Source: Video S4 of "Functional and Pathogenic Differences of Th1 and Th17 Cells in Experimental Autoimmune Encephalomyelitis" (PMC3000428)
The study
The authors compare two kinds of mouse CD4+ helper T cell, Th1 and Th17, polarized in vitro from 2D2 transgenic mice whose T cell receptor recognizes the myelin protein MOG. They transfer the cells into mice and also culture them with other cells.

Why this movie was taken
It belongs to the co-culture experiments on how T cells and astrocytes interact. Primary astrocytes from newborn beta-actin-GFP mice (green) were irradiated, plated, and pre-treated with IFN-γ and TNF-α; the co-culture protocol includes MOG 35–55 peptide. GFP marks the astrocytes; no label is described for the T cells. Three panels, left to right: astrocytes only, astrocytes plus Th1 cells, astrocytes plus Th1 culture supernatant without the cells. Fluorescent time-lapse; the paper states imaging every 30 min for 48 h, but the printed clock runs from 5 to 42 hrs over 38 frames, about 1 h per frame. No scale bar is visible in the frames supplied.

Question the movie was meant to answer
Do the GFP-positive astrocytes change over time in each of the three conditions, and if so, how, when, and how do the conditions compare?

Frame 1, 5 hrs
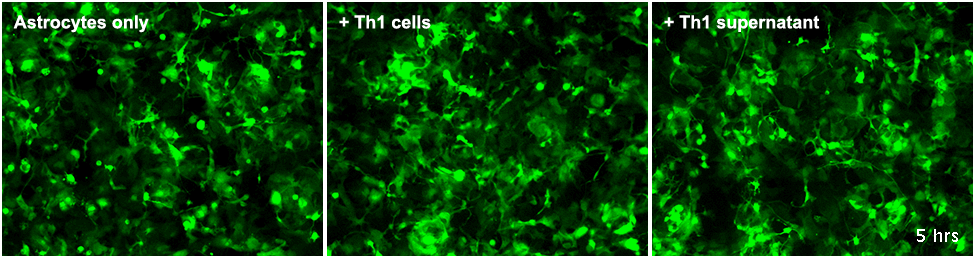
Astrocytes from newborn mouse brain form a living carpet here, and the experiment asks whether Th1 cells reshape or damage it, and whether that takes the cells themselves or only what they secrete. Irradiation should keep the astrocytes from dividing, so later changes would mostly reflect shape, movement or death. In other work, IFN-γ, helped by TNF-α, makes astrocytes display MHC class II; loaded with MOG 35–55, they could then engage the 2D2 receptor and reactivate the Th1 cells. Those T cells could act through contact, for example Fas ligand, or through cytokines, which the supernatant panel tests alone.

The beta-actin promoter drives GFP in most cell types, probably filling the cytoplasm, so the signal shows cell shape and would be lost if a membrane ruptured. It is not astrocyte-specific, and conventional primary astrocyte cultures can contain more than 15% microglia (PMC3419615), so some small bright cells may not be astrocytes. The Th1 cells have no described label and cannot be identified.

At 5 hours all three cultures hold a dense layer with a few sparse patches: thin, spread astrocytes lie dim beneath brighter, thicker cells with branching processes, and with Th1 cells these processes still cross between neighbours. Compact, rounded cells, perhaps poorly attached or dying, appear in every condition and are most numerous in astrocytes alone, so rounding at this stage cannot be blamed on Th1 cells.

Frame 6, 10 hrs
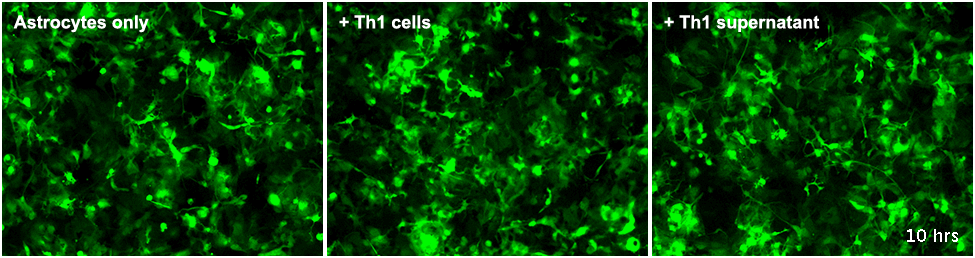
The GFP-filled cells are alive and remodelling in all three cultures, and those with Th1 cells now do so faster. By 8–10 hours the layer with Th1 cells changes from one hour to the next about one and a half times as much as astrocytes alone. Several cells there lose their smooth outlines: one with a few stout processes becomes comb-like by 8 hours and an open lattice by 10. Unlabelled Th1 cells may be crawling over or between the astrocytes and indenting them, but retraction or vacuoles could also open such gaps. Rounded GFP-free holes alone say little, because a ring-shaped cell was already present in astrocytes alone at 5 hours. The speed, within an hour or two, fits actin-driven reshaping better than new gene expression alone.

This is not yet destruction. The Th1 culture still holds a broad GFP-filled layer, although some bright rounded cells stand out in it. Astrocytes alone and those in supernatant also shift processes but keep mostly smooth, branching shapes, and the lone astrocytes show fewer compact round cells than at 5 hours, perhaps through spreading or detachment. So far, secreted factors alone do not visibly reproduce the comb and lattice shapes or the faster remodelling.

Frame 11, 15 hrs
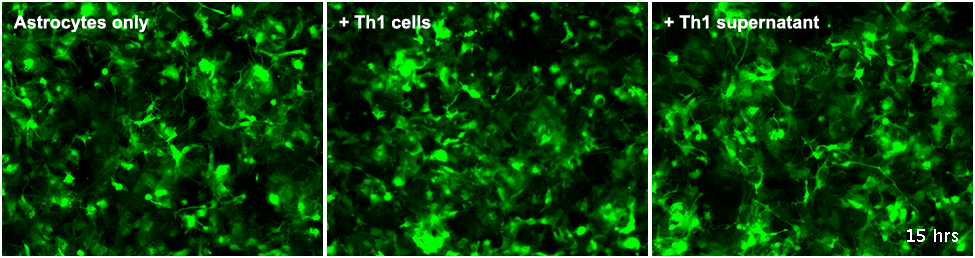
With Th1 cells present, the astrocytes are being reshaped continually but not yet destroyed. The open-lattice cell fills in again within about two hours, while a small ring of cytoplasm around a GFP-free centre appears elsewhere by 15 hours. Such reversible openings fit mobile, unlabelled T cells pressing on astrocytes, or the astrocytes' own protrusion and retraction, better than lasting damage. One ragged cell beside a sparse patch shifts inward and changes outline almost hourly, and another compact cell puts out processes at 14 hours and has largely withdrawn them by 15, so both keep a working cytoskeleton. Across this culture, short, stubby profiles increasingly replace long branches, though the dim layer and brightest cluster keep their GFP.

Astrocytes in supernatant keep their branches: a cell near the centre holds a long, thin process that has been there since 5 hours, while smaller cells around it change shape. Astrocytes alone change little overall. The contrast suggests that process loss needs the Th1 cells themselves, probably through contact or locally concentrated cytokines, but one field per condition cannot settle this.

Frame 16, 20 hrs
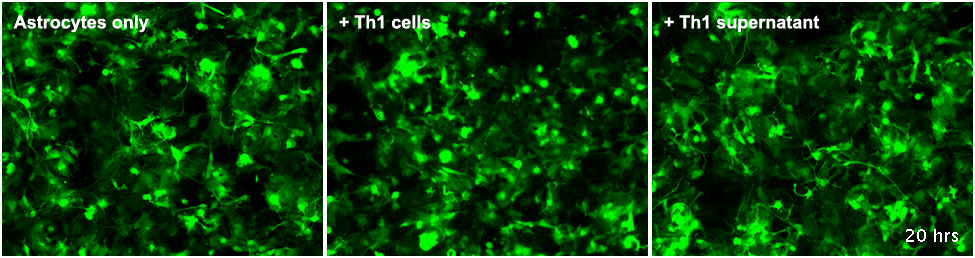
The astrocytes with Th1 cells are now going beyond reshaping: many are contracting into compact bodies, and the layer is starting to open. Rounded, GFP-filled cells become more numerous from about 17 hours, and one thick cell draws in its angular edges to become nearly spherical. The large bright cluster shrinks to a compact remnant. Between 17 and 18 hours a smooth-edged gap opens in the thin layer beside an older sparse patch, then persists. The thin cells' GFP there drops to background within that single hour, and little of it reappears in the cells around the gap, whose edges shift only slightly. That fits the sudden loss of a flat cell, by lysis or by lifting off, better than neighbours simply pulling apart; tension could still round the gap and stretch its rim.

Rounding need not mean death. One small cell is rounded at 17 hours and ragged and spread again by 19, and the rounded cells keep their GFP, so their membranes are probably intact. Others may be in early apoptosis, for example through Fas; shape alone cannot tell.

Astrocytes alone and in supernatant largely keep their branches, including the long process in supernatant, strengthening the case that the Th1 cells themselves are needed.

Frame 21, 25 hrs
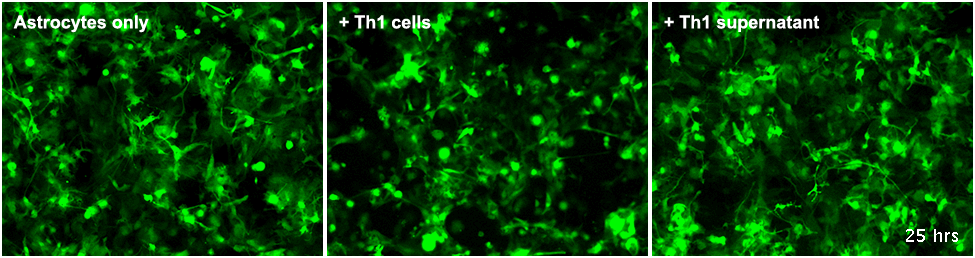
The astrocyte layer with Th1 cells is now coming apart, as patches of thin cells disappear one after another. A second smooth-edged gap, about the size of one or a few spread cells, opens between 20 and 21 hours, others follow at 22–23, and the first gap merges with the older sparse patch beside it between 22 and 24 hours. Each patch's GFP goes within an hour or two and largely fails to reappear at the new edges, and the culture as a whole loses about a sixth of its GFP signal between 20 and 25 hours. Retraction alone would pile that GFP up nearby, so some cells have probably lysed or lifted off. Some survivors stay tethered across the gaps by thin, straight strands, probably retraction fibres or stretched processes under tension.

Contraction continues too. A ragged, perforated astrocyte gathers into a sphere by 23 hours, and a diffuse cluster condenses into a bright mass by 25; both keep GFP. Small paired bodies in one gap could be apoptotic fragments or shrunken cells.

Astrocytes alone and in supernatant keep largely continuous, branched layers, and their sparse patches do not spread. The long process in supernatant is still in place, so process loss remains a feature of the Th1 culture.

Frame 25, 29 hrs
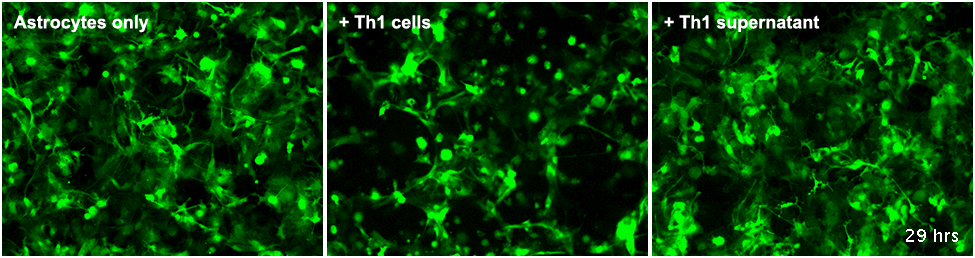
The astrocyte sheet with Th1 cells is collapsing into islands joined by taut cords. Most of the opening comes between 25 and 27 hours, when a broad patch of thin cells disappears along one side and the gaps merge; GFP-poor ground grows from about 50% to 56% of the field, then only to 58% by 29 hours. Little of the lost GFP reappears at the new edges, which points to cells lysing or detaching more than simply drawing back. Survivors line these gaps with smooth, inward-curving borders and thickened bands, as expected when contractile cells hang from a few remaining attachments. The slowdown could mean that tension has been released, or that most of the vulnerable thin cells have gone.

One astrocyte at a gap edge condenses into a ragged mass by 26 hours and a ball by 27, then becomes lumpy with small GFP-filled bodies beside it at 28. That resembles apoptotic blebbing, though torn retraction fibres could look similar. A neighbouring sphere keeps its shape and GFP throughout, so rounding does not lead quickly to lysis.

Astrocytes alone and in supernatant remain largely continuous and branched, so secreted products in this supernatant do not reproduce the collapse, at least by 29 hours.

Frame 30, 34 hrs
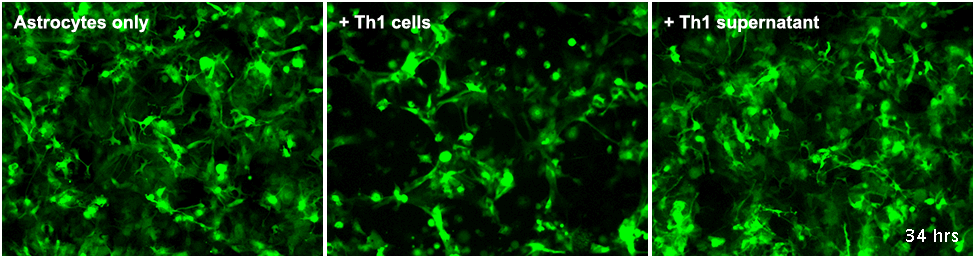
Astrocytes without T cells remain healthy and motile: they remodel constantly while their sheet stays whole. A small branched cell reshuffles its short processes hourly yet keeps one long branch, and a thin, straight process tipped with a small bulb appears by 33 hours and has shortened by 34. A compact, rounded cell shifts steadily across the layer from 31 hours, so a round shape here need not mean a dying cell. Irradiation, cytokine pretreatment and imaging therefore do not explain the collapse with Th1 cells.

In that culture, loss continues more slowly but now shows individual cells ending. Of two neighbouring spheres, the one that had been lumpy at 28 hours is still bright at 31 and gone at 32, with only faint specks of GFP left in its place; sudden lysis or fragmentation fits the specks better than crawling away, though detachment remains possible. The other sphere keeps its GFP. A band of stretched astrocytes bordering a lower gap, whole at 32 hours, breaks into a string of rounded bodies by 34, as dying or detaching cells would. A survivor still spans open space with radiating processes, so some cells remain anchored.

Astrocytes in supernatant stay crowded and branched, despite continued turnover of processes.

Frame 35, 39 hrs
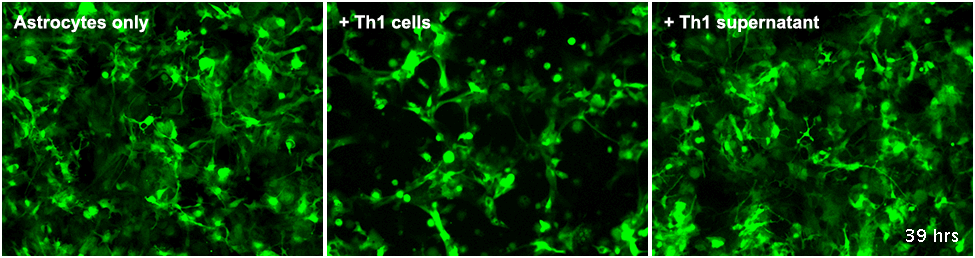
Astrocytes with Th1 cells are now a sparse but fairly stable remnant, losing cells locally rather than opening broadly as they did around 25–27 hours. A thick cell at the field's lower edge shrinks from 34 hours and by about 37 has become two small bodies, one around a GFP-free hole, through death, detachment or contraction. Most islands, cords and thin tethers persist, probably because these survivors are still anchored or the sheet's tension has already been released. The open ground is not resealed, so spreading and migration do not make up for the loss.

Astrocytes alone keep remodelling: small branched cells reach into or cross a sparse patch within an hour or two, and that patch never grows into a tear. One cell there holds a smooth loop around a GFP-free hole for hours without any T cells, so such holes are not a sign of T cell contact by themselves.

In supernatant, small star-shaped cells, perhaps astrocytes or microglia, extend and rearrange processes within a crowded layer, so the soluble products still do not reproduce the collapse.

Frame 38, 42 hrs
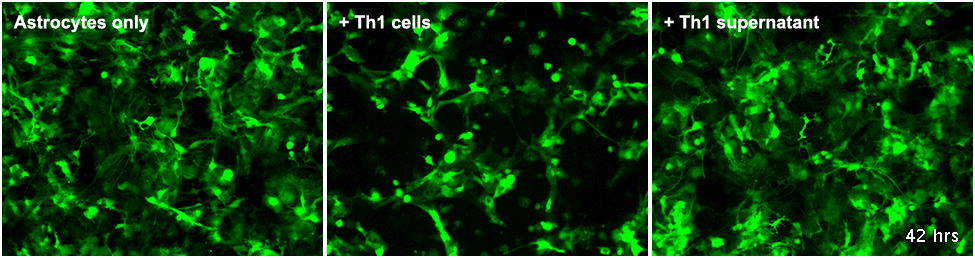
Astrocytes with Th1 cells end as islands and taut cords that barely change over these three hours: their hour-to-hour change is now about half that of astrocytes alone, so the collapse has slowed to a near standstill. Several rounded cells still hold GFP, many hours after rounding became common, and survivors do not spread back into the open ground.

Without T cells, both sheets stay whole while individual cells remodel. In the lone culture, a compact cell sends out a thin, beaded process at 40 hours, withdraws it by 41, and by 42 extends a thicker one that reaches the tip of a neighbour's. In supernatant, a small star-shaped cell draws in by 40 hours and elongates by 41. Such fast, small branched cells could be microglia carrying the same GFP, and only staining would tell.

Overall, collapse needs Th1 cells present, probably through contact or high local cytokine levels. Astrocyte GFP is lost from the field and not just gathered into fewer cells, which favours killing or detachment over retraction alone, but the movie does not separate those two or show whether MOG recognition is required.

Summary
Cultured astrocytes form a sheet of thin, spread cells held to the substrate and to each other. With Th1 cells present, that sheet is lost in stages. At 5 hours all three cultures are dense and branched. By 8–15 hours the astrocytes with Th1 cells change outline about one and a half times as fast as those alone, and stubby shapes replace long branches. From about 17 hours many round up, and between 17 and 18 hours a lasting gap opens. More gaps open within an hour or two each, at 20–23 hours, as patches of thin cells lose their GFP; gaps merge at 22–24 hours, and loss is fastest at 25–27 hours, leaving islands joined by taut cords. Single cells then end locally, including a sphere that vanishes between 31 and 32 hours and leaves faint specks. By 39–42 hours the remnant is nearly static, with open ground not resealed. Astrocytes alone or in Th1 supernatant keep remodelling, but their sheets stay whole. Th1 cells probably act by contact or by locally concentrated cytokines, perhaps after recognizing MOG peptide on MHC class II; none of these steps is visible here.

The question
Yes, the astrocytes change in all three conditions, but only those with Th1 cells lose their sheet. GFP-poor ground there grows from about 35% to 65% of the field, while it stays near a third in astrocytes alone and slightly under a third in supernatant. Total GFP signal falls by about 37% with Th1 cells but does not fall in the other two, although clipping of the brightest cells makes that figure approximate. So the answer is clear at the level of the culture. How is only partly answered: little of the GFP lost from a new gap reappears in its neighbours, so retraction alone is unlikely, but lysis, fragmentation and detachment cannot be fully separated. One field per condition and unknown supernatant strength limit the claim about soluble factors. Companion movies of the study help: astrocytes with Th17 cells do not collapse into islands, and with an MHC class II blocking antibody the Th1 culture opens hours later and less completely, consistent with a role for antigen presentation, again from single fields.

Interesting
First, the gaps open abruptly, with smooth rims and little displacement of neighbours. This suggests that whole thin cells lyse or lift off, and that tension afterwards shapes the rims and cords (moderately sure). A membrane-impermeant dye during imaging would show whether each patch leaks as its GFP goes; blebbistatin or a ROCK inhibitor would test tension, though T cell motility would need a separate check.

Second, no single killing pathway explains the collapse. In companion movies gaps still open with anti-FasL, a granzyme B inhibitor, the caspase inhibitor ZVAD or anti-IFN-γ, each alone (fairly sure for those fields; whether each block was complete is unknown). Combined blockade, with labelled T cells to show contacts, would test redundancy.

Third, many rounded cells keep GFP for hours, so rounding is not lysis (fairly sure), while faint round bodies over the open ground could be leaking, out of focus, or other cells that took up GFP (unsure). Caspase and permeability dyes and replating would separate these. Small, fast branched cells in both cultures without T cells could be microglia, which commonly contaminate astrocyte cultures (PMC3419615; low confidence here); Iba1 and GFAP staining after imaging, or depleting microglia, would show their identity and any role.

